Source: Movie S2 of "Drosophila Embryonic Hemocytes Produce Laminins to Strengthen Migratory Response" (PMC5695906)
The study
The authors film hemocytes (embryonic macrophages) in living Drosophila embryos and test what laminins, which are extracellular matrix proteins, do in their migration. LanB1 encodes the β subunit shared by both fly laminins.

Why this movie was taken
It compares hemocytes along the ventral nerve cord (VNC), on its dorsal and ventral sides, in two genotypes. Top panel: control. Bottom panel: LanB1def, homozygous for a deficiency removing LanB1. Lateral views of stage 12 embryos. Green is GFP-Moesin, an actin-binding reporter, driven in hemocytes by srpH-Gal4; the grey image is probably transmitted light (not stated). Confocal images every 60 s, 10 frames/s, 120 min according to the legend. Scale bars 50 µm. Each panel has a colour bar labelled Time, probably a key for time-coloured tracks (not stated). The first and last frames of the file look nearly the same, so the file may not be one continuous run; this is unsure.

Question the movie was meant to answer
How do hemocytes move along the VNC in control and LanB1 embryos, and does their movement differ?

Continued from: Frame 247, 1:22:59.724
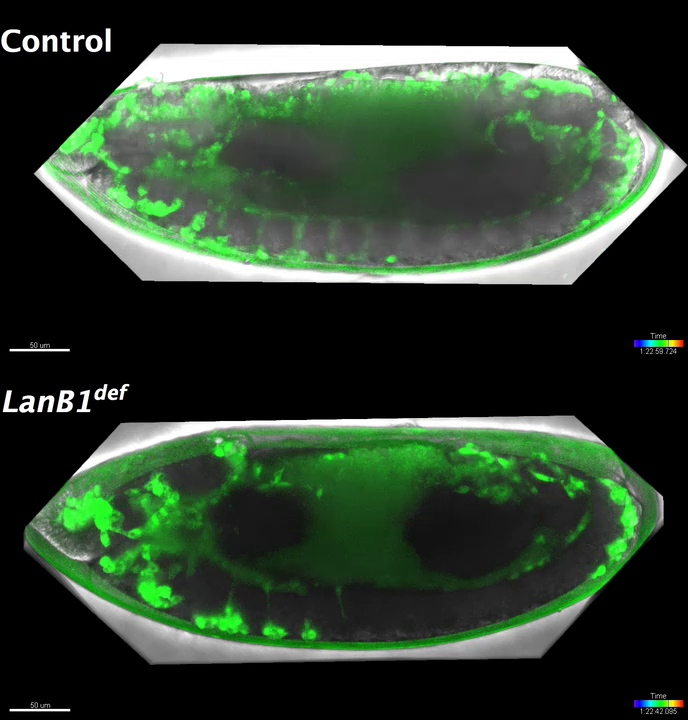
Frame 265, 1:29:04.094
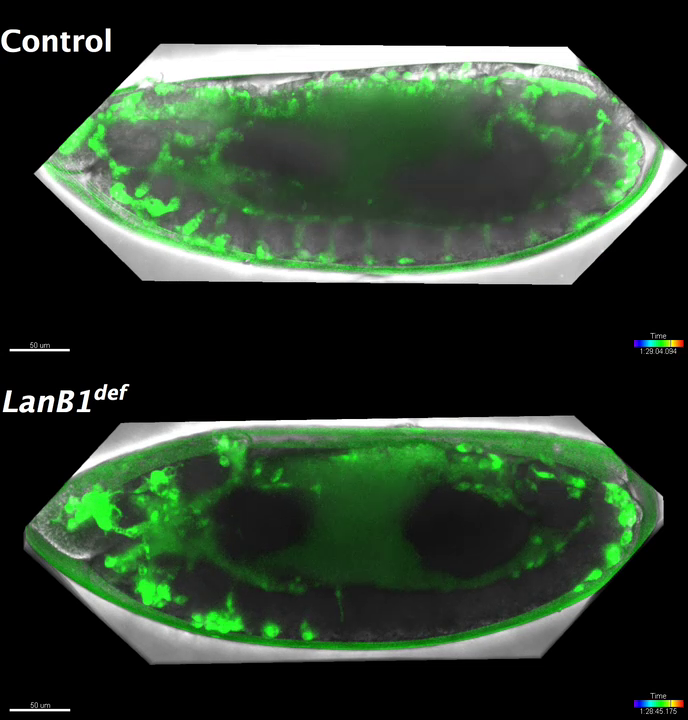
Control hemocytes now occupy the VNC from both ends, while mutant ventral cells remain stalled despite movement at the tail. The control's front cell elongates along the ventral face and gains about 11 µm in six minutes, keeping its earlier pace. Ahead of it, two new columns appear at segmental spacing, one with a small ventral body at its base, as signal also strengthens at the cord's tail end. These probably come from dorsal cells or the tail group entering channels, so the ladder need not be built only by the ventral front.

In the mutant, the leading cell raises another peak and the thread above the isolated cell disappears, but neither cell advances. The farthest dorsal thread persists without delivering a body. Near the tail, hemocytes string out from their cluster and the foremost lies roughly 20 µm farther along the ventral surface, toward the VNC. Because the cluster itself hardly shifts, this looks like crawling, strengthening the case for a local VNC limitation over general immobility.

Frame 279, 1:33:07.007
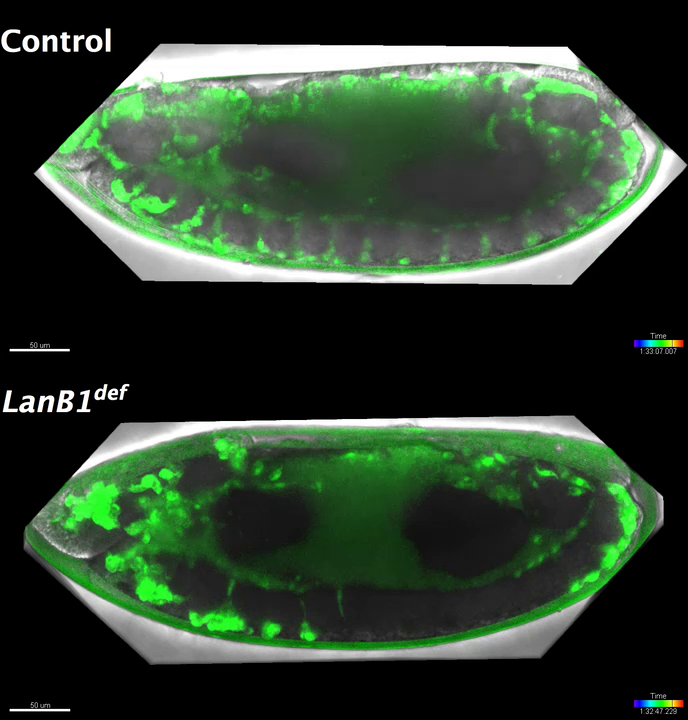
Control hemocytes are filling channels ahead of their ventral front and closing the dorsal row, while mutant hemocytes again connect across the VNC without moving along it. In the control, the front cell rounds up and pauses, but the columns ahead of it thicken, and compact actin-rich bodies appear partway up the next two toward the tail. On the dorsal face, signal advancing from the head and from the tail now meets in a nearly unbroken line. Cell bodies are probably entering channels from that dorsal row, which strengthens the view that the ladder is built from several directions.

In the mutant, the leading cell's peak joins a process from the dorsal face within about two minutes, then flattens as the link thins. A fine thread next reaches the patch beyond the isolated cell, whose top sharpens toward it. No ventral body advances, and a wide stretch of the dorsal face between head and tail groups stays without signal, so contact across the cord does not supply forward traction.

The mutant head mass withdraws its long arm, again showing intact contractility. Near the tail, separate cells elongate into a nearly continuous chain, but the foremost gains only a few micrometres, so its earlier run has not been sustained.

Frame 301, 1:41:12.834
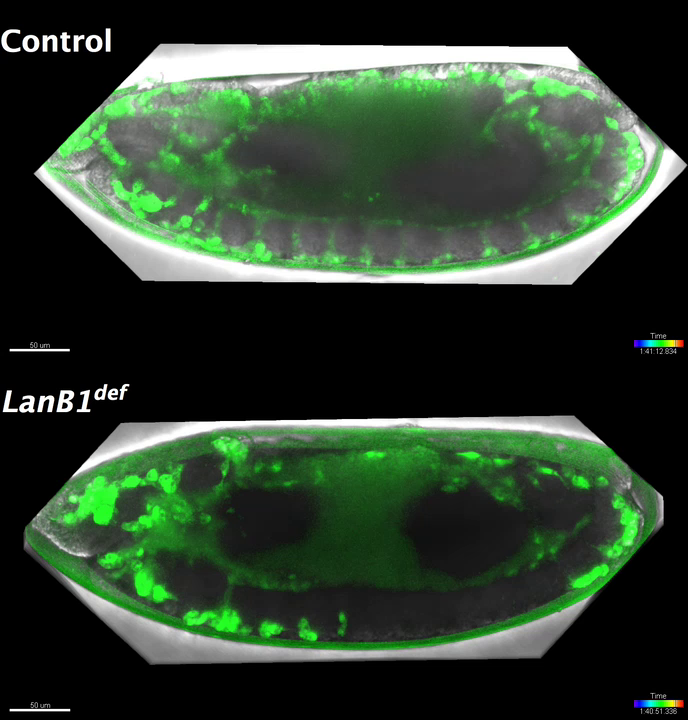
Hemocytes in both embryos now move through the VNC from its dorsal to its ventral side, and in the mutant this delivers another cell. The mutant's farthest dorsal thread lets go of the dorsal face, slides about its own length ventrally in eight minutes (2-3 µm per minute), then thickens into two small lumps close to the ventral surface. That channel therefore admits bodies as well as processes, and passage without LanB1 looks slow or delayed rather than impossible.

Travel along the ventral face remains the weak step. The patch cell raises a peak and then rounds up, the isolated cell holds position, and the leading cluster rebuilds its dorsal link without advancing. Hollows in some mutant hemocytes are probably engulfed debris.

In the control, bodies that had been partway up two channels ahead of the front now lie roughly 10-15 µm nearer the ventral surface, so the ventral row is being filled by crossing as well as crawling. Near the mutant's tail, the chain breaks and its foremost cell elongates in place.

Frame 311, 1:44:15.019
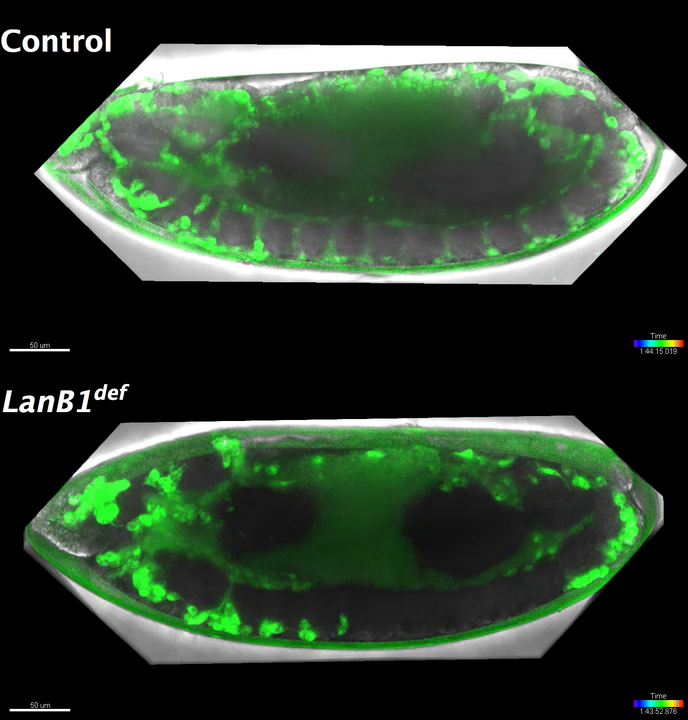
Hemocytes in both embryos are reinforcing their links across the VNC, with little rearward travel in three minutes. In the mutant, the leading cluster draws up into a steep peak that joins the process from the dorsal face, making a stronger connection than the thin link before. A dim, low body sits just ahead of its base, but the cluster's bulk does not follow it. The isolated cell, the patch cell and the newest arrival keep their places, the last without its dorsal thread. This again suggests that some ventral attachment remains without laminin while sustained traction is weak.

In the mutant head, a string of hemocytes gathers into a compact, branched group within about two minutes, further evidence of working contractility. The tail's foremost cell gains only a few micrometres.

In the control, the cell that had led the ventral front leaves its column and shifts about 10 µm back toward the head, so with cells now on both sides its travel is no longer one-way; another cell appearing there as it left focus could look the same. An upright column strengthens above a ventral cell near the head, and a fine column spans the cord closer to the tail. Bodies in other channels settle at the ventral surface, consistent with continued filling by crossing.

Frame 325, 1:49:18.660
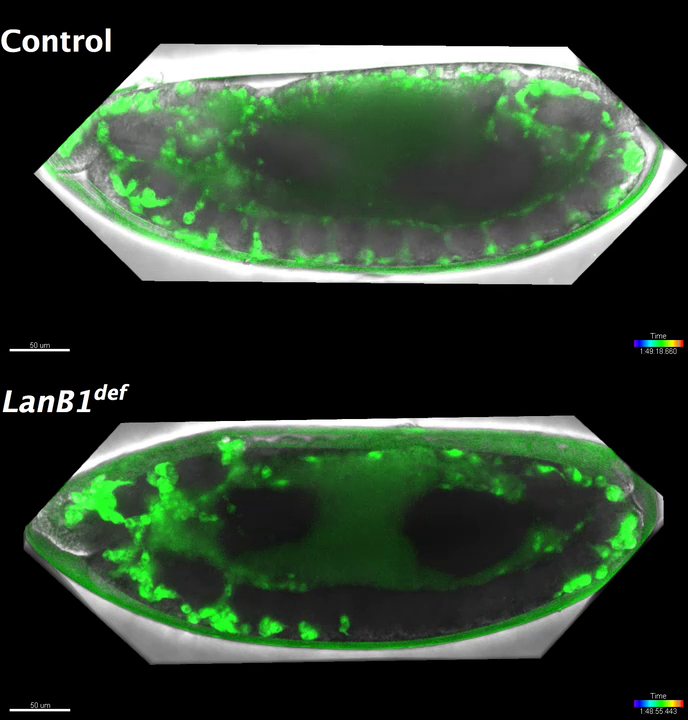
Control hemocytes are building up actin-rich bodies along the ventral VNC face and still moving on its dorsal face, while mutant cells gain no ground on either. In the control, signal at the bases of neighbouring mid-cord channels broadens and nearly joins along the ventral surface. Cells are probably settling and spreading where they emerged, though focus may add to this. On the dorsal face, a bright patch extends roughly 25 µm rearward, around 3 µm per minute, so the row is still being fed from the head.

In the mutant, the leading cluster's steep peak subsides as an actin-rich lump climbs a few micrometres up its dorsal link. The link thins below the lump but does not clearly part, so material, perhaps a cell body, can also move dorsally through a channel. The dim body ahead of the cluster rounds up, and the cluster does not follow it. The isolated cell, the patch cell and the newest arrival change outline but hold position, so arrival by crossing is still not followed by travel along the face.

Near the mutant's tail, the foremost cell parts from its neighbours, shortens and gains only a few micrometres, while cells behind it gather into a compact clump. Contractility and detachment remain intact, but the earlier fast run there has stalled, so motility outside the VNC is also intermittent.

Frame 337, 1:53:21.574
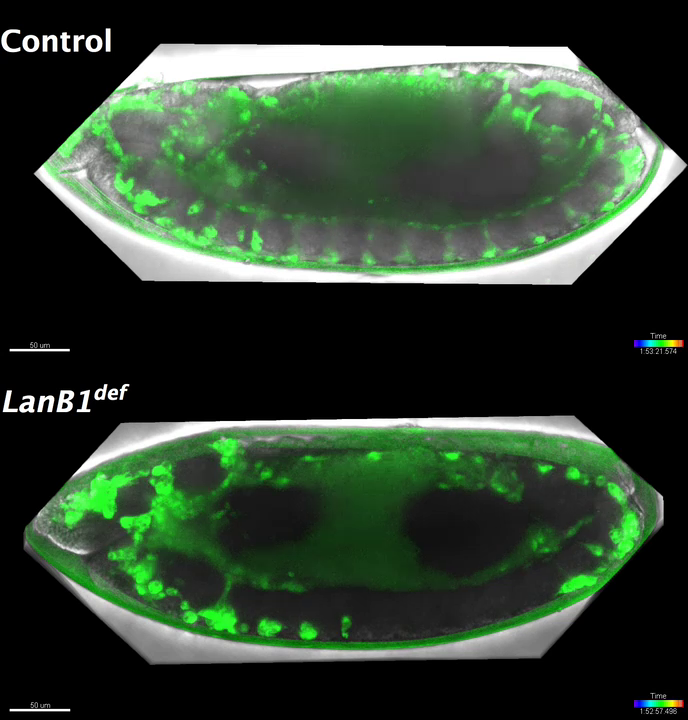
Control hemocytes are redistributing actin within the VNC ladder they have built, while mutant ventral cells stay tied across the cord without moving along it. In the control, the beaded column nearest the head condenses within about two minutes into a compact body lifted slightly off the ventral face, and a second upright body strengthens beside it. These are probably cell bodies shifting within the channel, though focus could contribute. Mid-cord signal separates back into segmental bases, so its near-joining was not lasting, while a column toward the tail now spans the cord more clearly.

In the mutant, the lump on the dorsal link is lost and the link evens out into a thin, continuous strand between the dorsal face and the leading cluster. The isolated cell, patch cell and newest arrival stay put: they remain attached, but a lasting contact across the cord does not become ventral traction. At the tail, the foremost cell rejoins a neighbour without advancing, and a thin strand extends tailward beside the yolk, showing that protrusion continues there.

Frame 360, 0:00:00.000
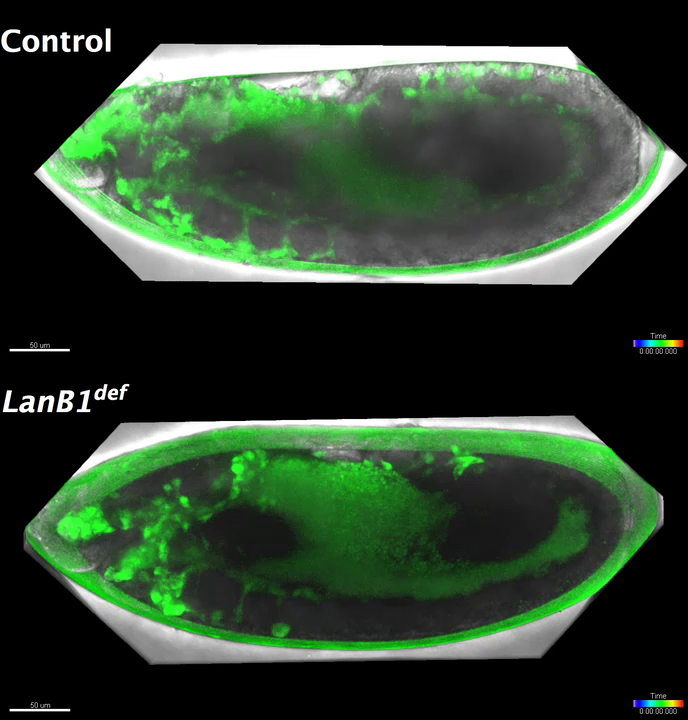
The hemocytes have not reversed: the clock returns to zero because the file restarts, which shows it is not one continuous run. In the last minutes before that, the mutant's leading cluster keeps its dorsal link while the ventral cells hold position, and the control ladder persists.

Start and end compared, control hemocytes go from a stream reaching mid-embryo to segmental columns and bodies along almost the whole VNC, with an unbroken dorsal row. In the mutant the cluster ends about 40 µm farther along, a little over one segment, with three separate cells ahead of it, most or all probably delivered by crossing. My repeated "no advance" therefore understated small steps, and added lobes, that sum up. On the dorsal face, the mutant's head and tail groups remain about 170 µm apart.

Tail hemocytes reach the posterior end in both embryos and the cord tissue retracts by a similar distance, so general developmental arrest is unlikely. Near the mutant's tail, cells have also moved some 60 µm forward along the ventral surface since about 1:13, so ventral crawling is not abolished. Without LanB1, protrusion, contraction and some crossing survive, but sustained travel along the cord is poor. Weak traction probably contributes, but altered spaces or cues, or other genes lost in the deficiency, could too; each genotype is one embryo.

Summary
Hemocytes crawl by extending actin-rich protrusions, gripping and contracting, and need passable space. In the control (0:00), they already line the front of the ventral VNC face, with columns crossing the cord. The ventral front then gains about 60 µm by 1:33, with runs near 2 µm/min after 1:17. Germ band retraction slides the cord tissue headward under these cells until about 1:15, so relative to the tissue the front gains about 90 µm, or three segments. Tail hemocytes, at first carried by the tissue, crawl headward along the dorsal face from about 0:57 at 3-4 µm/min. The dorsal row closes by about 1:33, as bodies enter channels ahead of the ventral front.

In LanB1def, hemocytes protrude, retract and contract, but the isolated ventral cell stays put throughout. The cluster behind it gains about 40-50 µm, little over one segment, mostly by 1:07 and partly because a crossing cell joins it near 0:45. Threads span the cord repeatedly, and probably deliver further cells at 1:13-1:17 and by 1:41. The tail's dorsal group advances until about 1:01, then stops, leaving a gap of about 170 µm. Near the tail, other cells crawl some 60 µm along the ventral surface after 1:13.

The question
Mostly answered for these two embryos. Control hemocytes move along both VNC faces from both ends and fill segmental channels; mutant hemocytes occupy far less and stop early on the dorsal face. The clearest comparison is 0:00, 0:38, 1:07 and 1:33. Measured against the sliding segments, the ventral difference is about threefold in segments; measured against the eggshell it looks much smaller. Retraction ends slightly earlier in the mutant, about 1:01, so youth does not explain its delay, although it started farther behind. No tracks are visible, each genotype is one embryo, and focus hides cells. The movie cannot separate weak grip from altered space or cues, or LanB1 loss from other deleted genes.

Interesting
1. Hemocytes appear to reach the ventral face through segmental channels, in both genotypes. A thread touched the isolated mutant cell at two minutes, so even it may have crossed. Crossing may need laminin less than travel along the cord does. Moderately sure; focus could mimic crossing. Test with nuclear and membrane markers in deep z-stacks, photoconverting dorsal cells.

2. Mutant dorsal tail hemocytes advance faster than the tissue, then halt about when retraction ends, while control ones keep going. They may need laminin for the last stretch, or the moving tissue may have helped them. Sure of the halt, unsure of the cause. Test by tracking cells against labelled segments in many embryos, restoring laminin in hemocytes only, and checking rescue with a LanB1 transgene.

3. Mutant hemocytes stay clumped, and at 1:23 a bridge to the head mass breaks and recoils. Without laminin, cell-cell attachment may outcompete traction, or crowding may simply follow stalling. Low confidence. Test by measuring separation times after contact across many embryos, and by cutting bridges with a laser to see whether freed cells advance.

